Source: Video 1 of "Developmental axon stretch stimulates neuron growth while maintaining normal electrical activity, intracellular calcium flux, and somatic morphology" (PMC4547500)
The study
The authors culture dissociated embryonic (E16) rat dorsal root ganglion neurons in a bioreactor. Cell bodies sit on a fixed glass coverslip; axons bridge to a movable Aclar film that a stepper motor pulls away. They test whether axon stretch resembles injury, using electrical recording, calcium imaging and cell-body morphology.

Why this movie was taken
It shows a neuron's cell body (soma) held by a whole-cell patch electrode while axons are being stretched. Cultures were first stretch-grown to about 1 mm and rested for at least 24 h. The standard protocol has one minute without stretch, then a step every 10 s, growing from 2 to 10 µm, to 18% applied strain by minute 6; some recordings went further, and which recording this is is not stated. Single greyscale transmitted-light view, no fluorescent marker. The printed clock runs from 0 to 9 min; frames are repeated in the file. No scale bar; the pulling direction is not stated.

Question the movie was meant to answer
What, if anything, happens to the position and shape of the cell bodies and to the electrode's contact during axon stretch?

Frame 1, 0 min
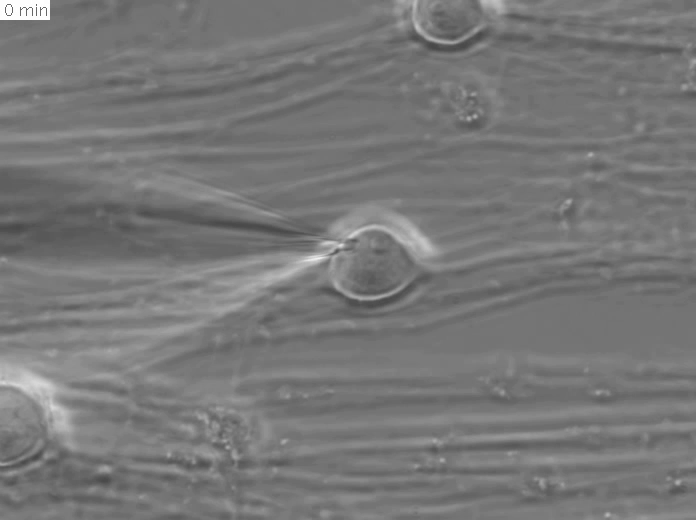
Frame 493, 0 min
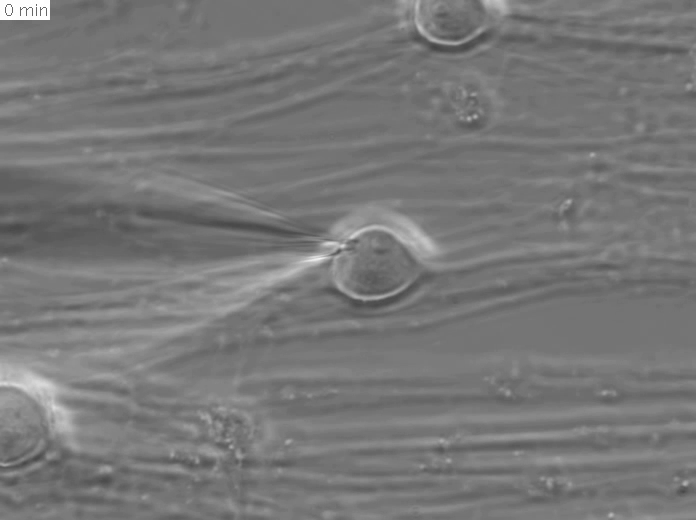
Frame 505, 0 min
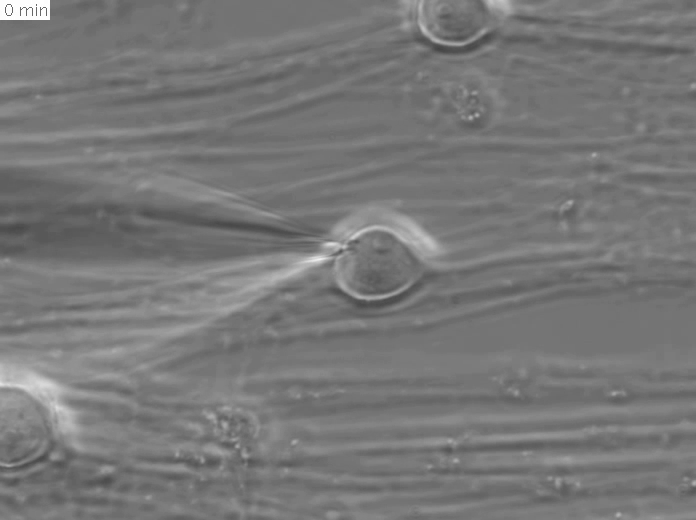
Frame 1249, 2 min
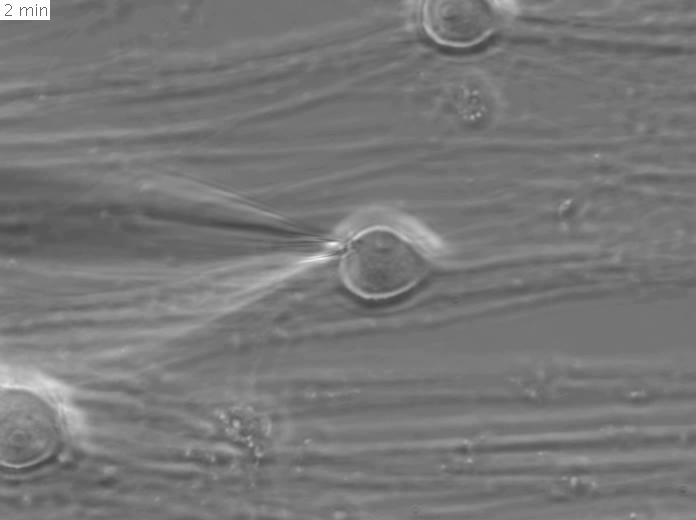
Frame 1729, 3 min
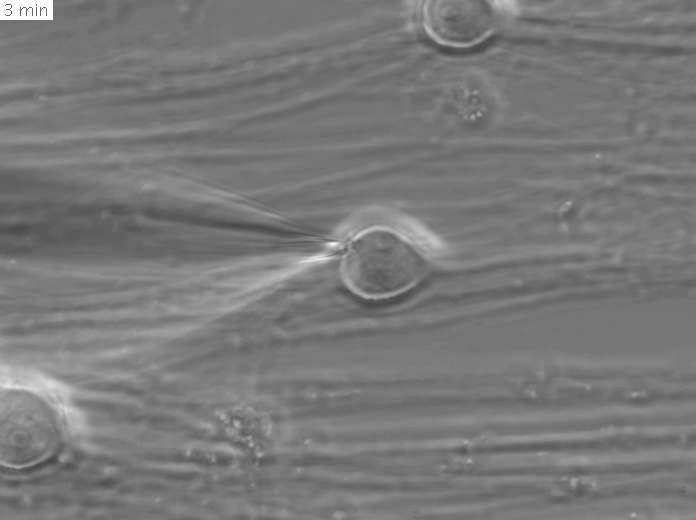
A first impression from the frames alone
The patch contact lengthens into a probable membrane tether without visibly breaking. Seen: the pipette mouth overlaps the soma edge at 0 min, lies at the edge by about 3 min, and by 9 min sits just outside the rear membrane, joined by a short pale bridge. The rear outline beside it also looks straighter and more angular late on. Established: pulling a sealed pipette off a cell can draw membrane into a tether or a resealed patch, changing access resistance. Inference: the neuron keeps its connection by feeding membrane to the patch, so the recording may survive stretch only while the contact geometry changes. An excitability measurement during stretch could then include an electrical change that comes from the contact and not the axon.

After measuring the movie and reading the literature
Stretched neuron slides partly off its recording electrode
In the one neuron filmed, pulling on the axons drew the cell body a few micrometres away from the glass recording electrode, probably leaving a short neck of membrane between them, a kind of slippage the authors themselves describe.

A neuron's cell body is held by a recording electrode while its axons are pulled. The first reader saw the contact change from overlap to a short pale bridge and suspected a membrane tether that could alter the recording.

The decisive tests, a membrane dye, series resistance during this movie and an electrode moved off an unstretched cell, cannot be run here. All of this concerns one patched cell.

What is seen is that cell and electrode separate. The movie is refocused near frame 2971, so I measured within three stretches of constant focus. In all three the membrane moved further right than the electrode tip. The whole rear gained about 22 px, but that overstates the contact: membrane just below it gained 15.5 px and just above it only 7.3 px, most of that after frame 3961. With a scale inferred from Video 4, the contact opened by roughly 2.5-5.5 um. Part of the change is therefore the cell deforming around a held contact. The tip's own motion also varies with the tracking window.

Enlarged frames show the mouth edges inside the cell at first, then membrane across the mouth before the refocus, and at the end a small gap with a pale link. The claimed angular outline stays unmeasured: my ridge tracing was unstable.

The cause is inferred. Both unpatched cell bodies in view moved as far, and the gap closed slightly when the culture sprang back at frame 4451, as axon tension would predict. The electrode moved right too; whether the operator followed or the cell dragged it is unknown.

The link is near the resolution limit and changes with focus. Video 4 makes membrane likely. It matches the last frame (62 of 90 feature matches against 3 of 35 for a mirrored control), so it is the same cell later, not a repeat. It opens with a short neck that draws out without a visible break. The time between the movies is unrecorded.

The caution about recordings is already in the source paper: cells pulled out of electrodes at 5-18% strain, smaller spikes blamed on patch integrity, and most real-time patches possibly compromised. Another group always lost the seal when stretching patched cells.

What remains is small. This is probably the cell whose patch held to 52% strain with 'no sign of degradation', and its reported values did not follow strain (Fig 5). That speaks against a large contact effect here, and suggests steady traces can accompany a changing contact. No trace is time-matched to the movie.

Verdict: separation confirmed in 1 of 1 cells, a neck likely, the electrical consequence untested, the general point already printed.

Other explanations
1. Focus or halo artefact: 5% for the separation, about 20% for the bridge seen in this movie. For: refocus, and merging at 3951. Against: below-contact membrane gains 7.9 px on the tip before the refocus and 7.6 px after it within constant focus.
2. Electrode withdrawn or drifting left: under 5%. Tip and shank move right. Operator following and drag by the cell cannot be separated.
3. Seal lost, tip only beside the cell: about 8%. Against: Video 4's continuous neck, and the patched soma being pulled back about 10-13 px as the electrode leaves, against 2-3 px for neighbours.
4. Soma deformation around a held contact, without sliding: about 15% as the main account before frame 3931. For: membrane above the contact stayed nearly with the tip. Against: mouth edges leave the cell interior by 2001-2481, and all three membrane positions gain 4.8-5.9 px on the tip after 3961. Probably both occur.

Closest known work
Nearest: PMC4547500 (source, opened). Same: slippage during stretch, its suspected electrical effect, and the tether of this same cell in Video 4. New here: only a measured tip-to-membrane separation during stretch in that one cell.
PMC6519351 (opened): patch clamp of DRG-derived F11 cells on a strained substrate; stretching a patched cell while following it with the manipulator always lost the gigaseal. Same problem; no tether described.
PMC8230032 (not opened, abstract only): pipette-pulled neutrophil tethers; general phenomenon, no recording.

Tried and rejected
- One tracking chain across the refocus: scores fell to 0.36-0.88.
- Axon bundles as a background reference: template stuck at 5.6-5.9 px along straight axons.
- Rear-outline angle from the brightest ridge: slope jumped from -5 to 22 degrees between frames because the trace hopped between double lines; no result, so the angularity claim stays untested.
- Bridge brightness as evidence: changes with focus.
- Tip moving with the nuclear region frame by frame: correlation only 0.51 and 0.47; tip with shank -0.04 and 0.31, so drag on the electrode is not shown.
- Whole-rear separation as the contact gap: replaced by local values after a check.
- Literature searches returned no measured patch-contact lengthening during axon stretch.

